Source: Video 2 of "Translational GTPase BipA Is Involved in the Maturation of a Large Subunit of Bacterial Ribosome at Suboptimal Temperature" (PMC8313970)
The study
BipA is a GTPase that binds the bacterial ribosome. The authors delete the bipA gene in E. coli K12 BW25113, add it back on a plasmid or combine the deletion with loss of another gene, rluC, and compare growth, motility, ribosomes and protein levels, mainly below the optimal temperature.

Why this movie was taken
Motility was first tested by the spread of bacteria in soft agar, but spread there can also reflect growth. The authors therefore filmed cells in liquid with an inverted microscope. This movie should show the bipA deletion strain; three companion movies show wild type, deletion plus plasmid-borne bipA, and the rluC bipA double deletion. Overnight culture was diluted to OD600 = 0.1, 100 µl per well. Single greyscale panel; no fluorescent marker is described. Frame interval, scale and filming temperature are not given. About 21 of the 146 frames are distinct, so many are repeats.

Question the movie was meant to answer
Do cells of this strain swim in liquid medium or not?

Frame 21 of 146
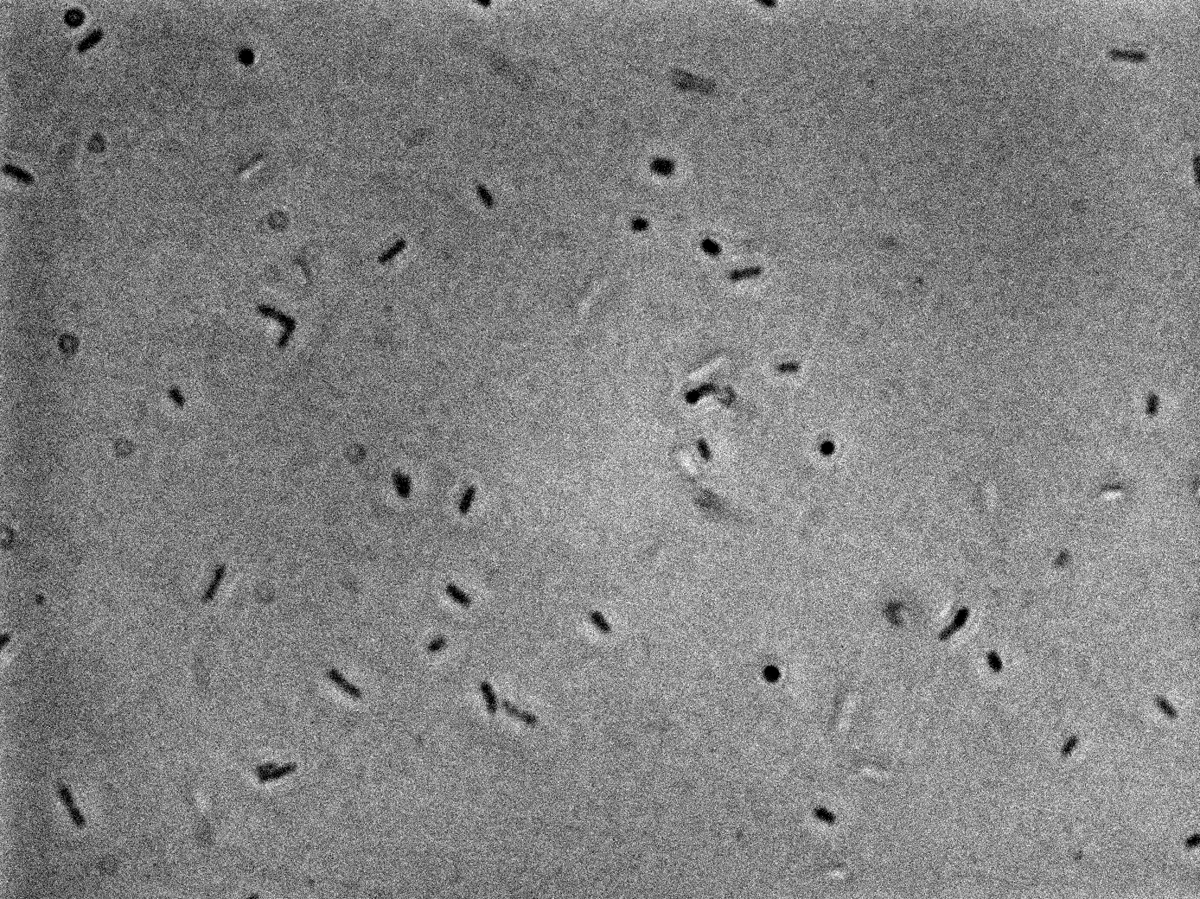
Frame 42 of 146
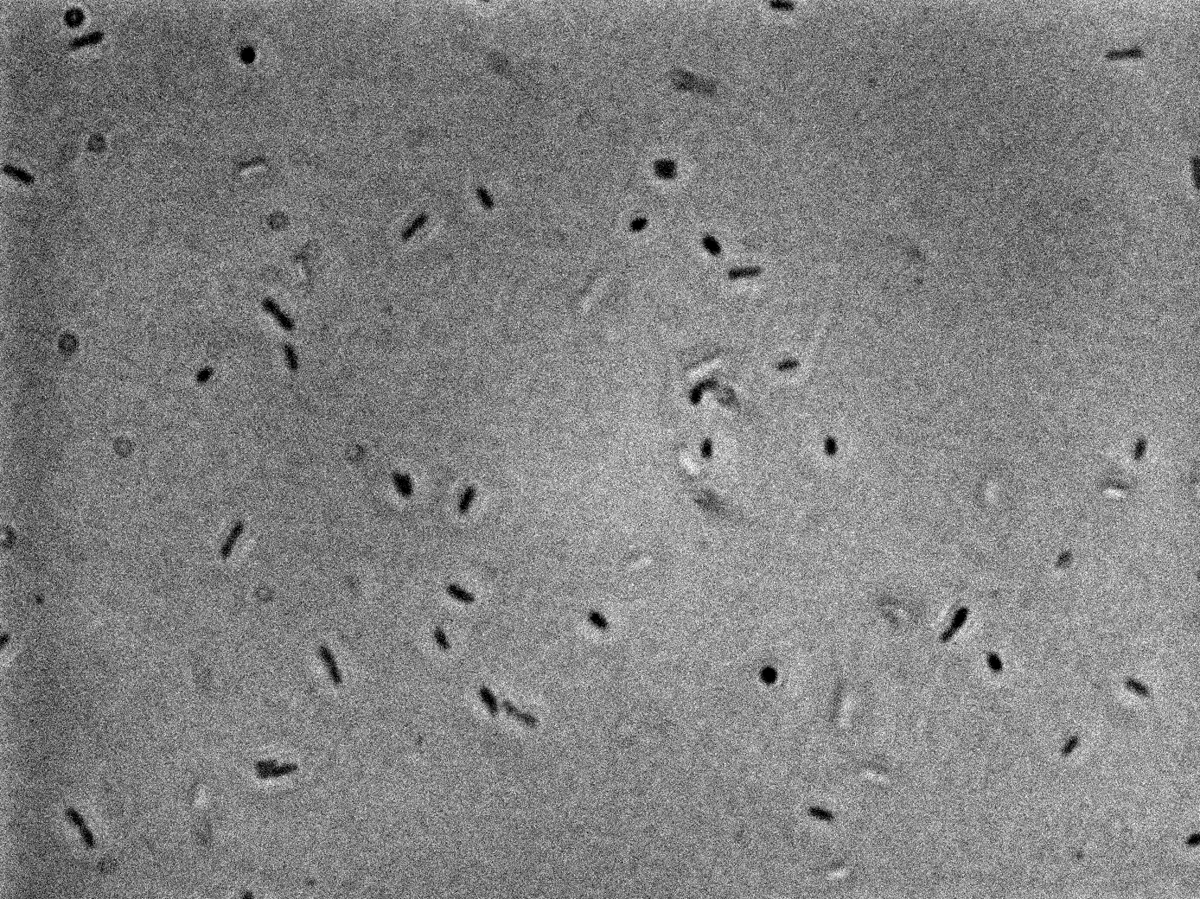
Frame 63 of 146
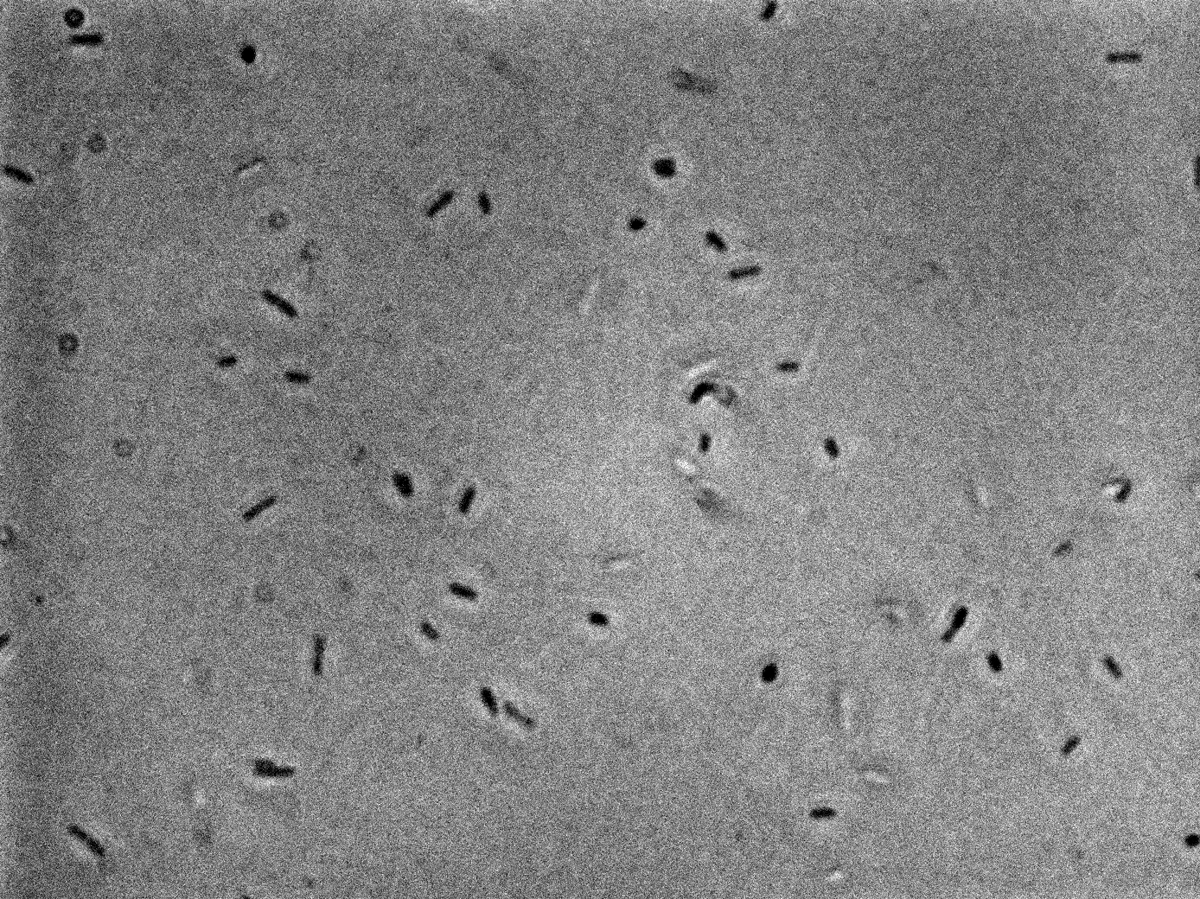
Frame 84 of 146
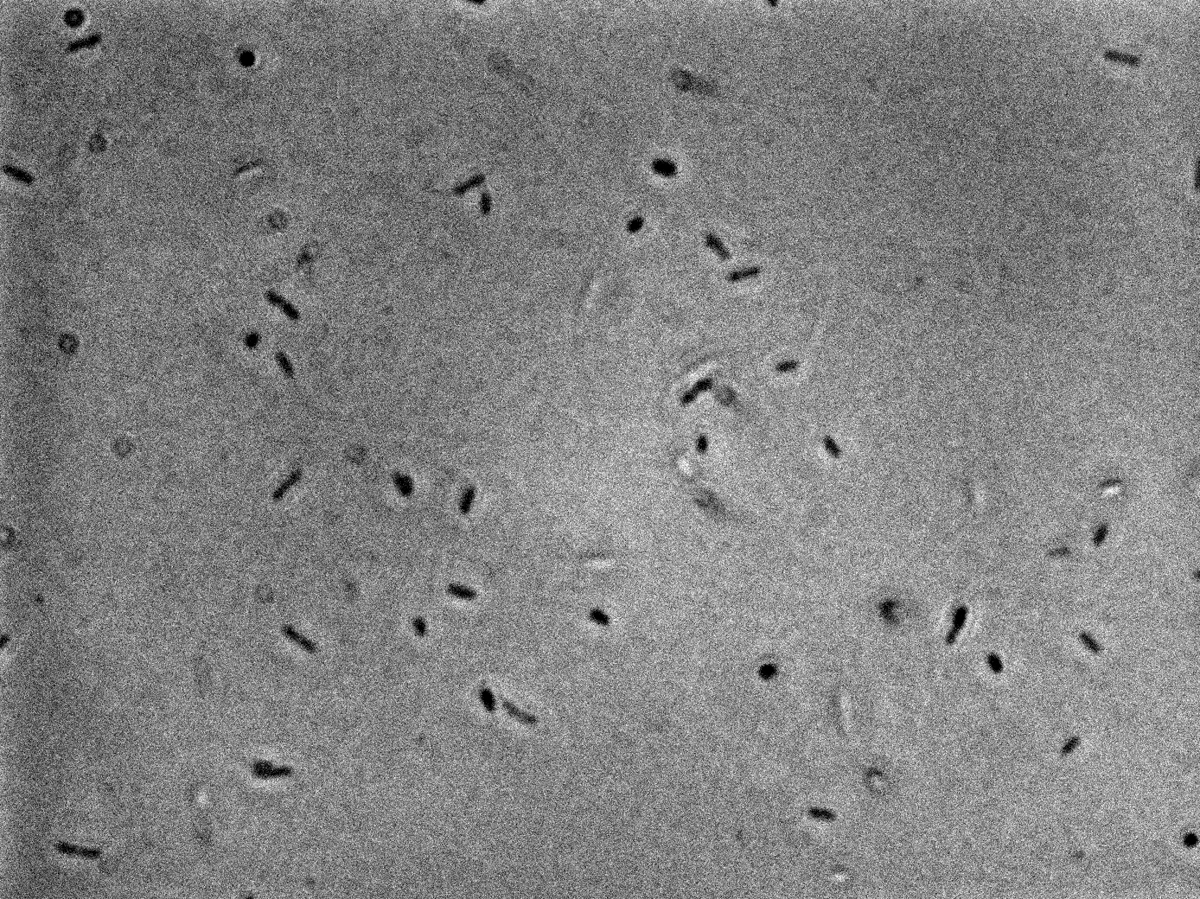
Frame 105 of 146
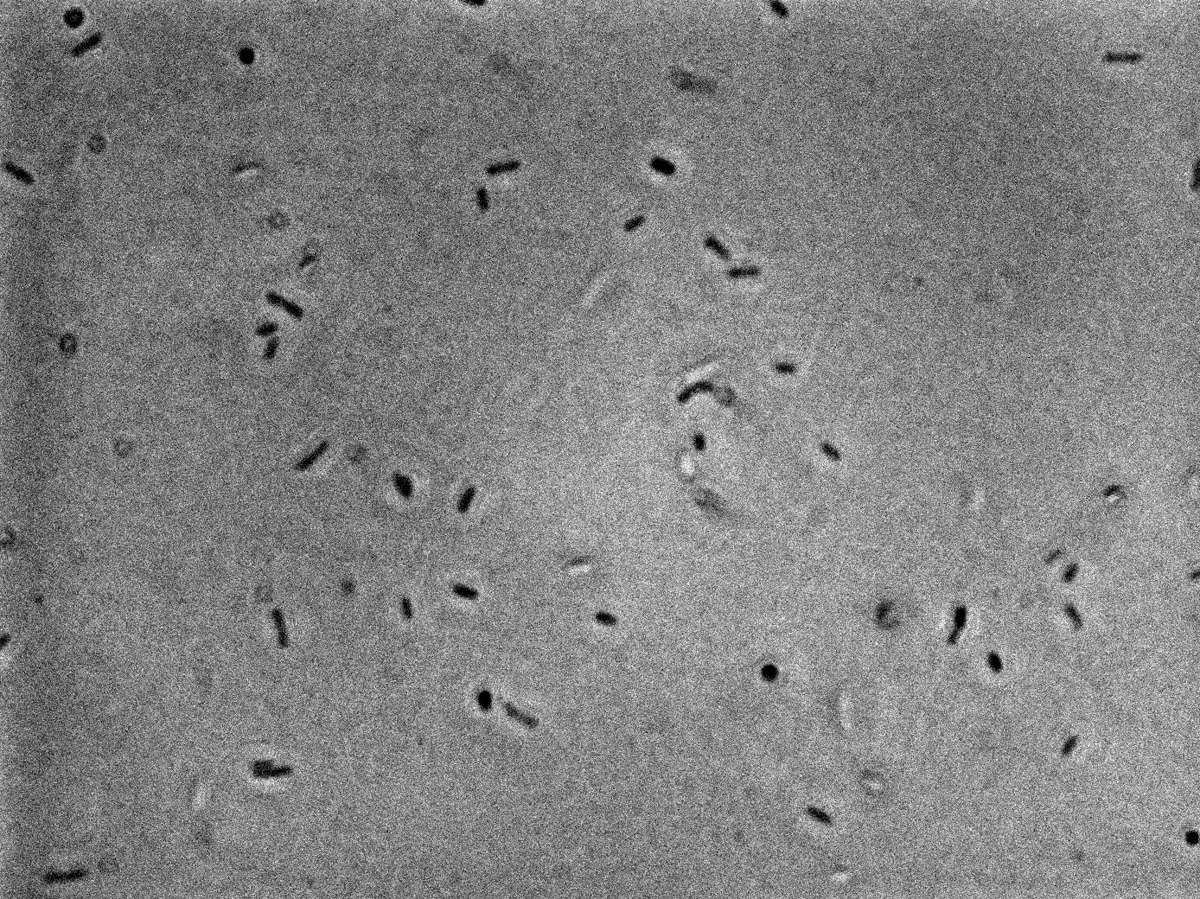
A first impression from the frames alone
The same pole loses one short cell and later receives another in a similar V. Seen: at frames 16-21 a short cell forms a V at the lower-right end of this rod and then leaves. By frame 126 a short cell is again at that end in a similar V, swings outward by 140, and the long rod itself looks somewhat steeper. Inference: a locally sticky pole, or a sticky glass patch beneath it, would explain repeated capture at one site better than two chance overlaps. By continuity the second cell is the wobbler from the left; if the two short cells were swapped while close at frames 105-120, the original partner rejoined its own pole, which would also be notable. The notes treated the two contacts separately.

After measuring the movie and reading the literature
Two bacteria brush past the same rod end
Two different short E. coli cells each move along one longer cell and meet the same end of it; the second is visibly deflected around that end, but two contacts, one of them unfinished, do not show that the end is sticky.

The claim is that one end of a long rod loses a short cell and later receives another, suggesting a sticky pole or glass patch. The whole case is two contacts on one rod, only one of which is seen to end, in 21 distinct images without drift.

The tests that would decide it cannot be run here: focal stacks, longer recordings, adhesin or flagella mutants. Three measurements also went against a simple fly-past. The second guest's earlier path, extended, misses its true position by about 20 px at the end, against residuals under 3 px. It made one 3.5 px step, shorter than all 11 of its free steps. The rod turned 14 degrees as the first guest left, more than any of 13 free turns, although overlap biases that fit. So the second contact is probably real and at one depth.

What is seen is narrower than claimed. The first cell starts across the rod's middle and moves off past the end: -0.03, 0.70, 1.20, 1.93, where 1 is the end. The second comes alongside (0.52), rounds the end (1.05) and is still touching, end-to-end, in the last image. They are different cells by size and unbroken separation. The rod is not stationary, and its end lay about 13 px away at the second contact, which argues against a glass patch.

Sticking is not shown. The first guest left. The second kept its sideways progress to within 1.1 px of prediction at frames 133 and 140, as expected of a cell turned aside by an obstacle, though a loose hinge would look similar. Single short steps occur in 16 of 47 mobile tracks over the four movies. Random placement of tracks gives a 9.5% chance that some cell in the movie is met by two movers. Random hits on this rod end at either tip about equally, so two sharing a tip is expected in about 24%.

Single passes of the same kind appear in wild type, twice, and once in the double mutant, which also lacks bipA. Two visits to one pole were not shown elsewhere. No frequency comparison between strains was made, so nothing is claimed about bipA.

The source paper uses the movies only to say that the strains swim; Figures 2 and 4 show soft agar and proteomics. Chance collisions with weak, reversible holding are known in E. coli aggregation. I put chance passes with bumping at 75% and a weakly sticky end at about 12%. The cause of the deflection, and whether cells swim or drift, is untested.

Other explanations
Weakly sticky pole or appendage tether, about 12%. For: two contacts at one end; guest 2 deflected, slowed once, and still touching for all 3 remaining images; rod turned when guest 1 left. Against: n = 2, guest 1 left, both arrived via the flank, sideways progress of guest 2 unchanged. Cannot be excluded.
Overlap at different depths, about 8%, mainly for contact 1 (crossing at frames 1-14). Deflection argues against it for contact 2.
Sticky glass patch, about 2%. Against: the pole lay about 13 px away at the second contact and the rod drifts.
Sisters, or original partner rejoining, about 1%. Against: sizes and unbroken separation.
Fluid coupling (may add to the leading account, not scored apart): rod centre moved right 283 to 289 px as guest 2 closed without touching, then back; but its free steps reach 4.9 px, so this is within its own wander.
Splice or drift artefact: excluded.

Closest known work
Nearest opened: PMC5056481, E. coli aggregation starts by random collisions of motile cells held by Ag43 or curli, with weak bonds and exchange. Same: chance contacts that can come apart. Differs: batch aggregation, negligible below OD 0.25 (here 0.1), no pole followed. Left as new: only this one rod's two contacts, which is an anecdote.
PMC7682190 (opened): bipA-deleted E. coli has altered capsule, LPS, biofilm and motility; no single-cell contact in passages read.
PMC4957798 (opened): Bordetella 'BipA' is a different, outer-membrane protein; false lead.
Abstract only: PMC12013901 (BipA in Salmonella); PMC5082759, PMC4438609 (near-surface E. coli motion).

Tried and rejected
1) Depth from darkness at the overlap: abandoned, cells near black. 2) Automatic merge/split counts: inflated by flicker and fixed debris, used only to find examples; a Video_3 example proved to be a fixed out-of-focus spot. 3) Rod fits: a check gave no output; a check failed at frame 133; replaced by a check with rod length held. 4) Swap of short cells at 105-120: rejected on size and continuity. 5) My first draft said the second guest moved on unaffected: withdrawn, its path was deflected. 6) My first draft used Video_4 to say contacts do not need loss of bipA: withdrawn, that strain also lacks bipA. 7) Bordetella BipA: different protein.

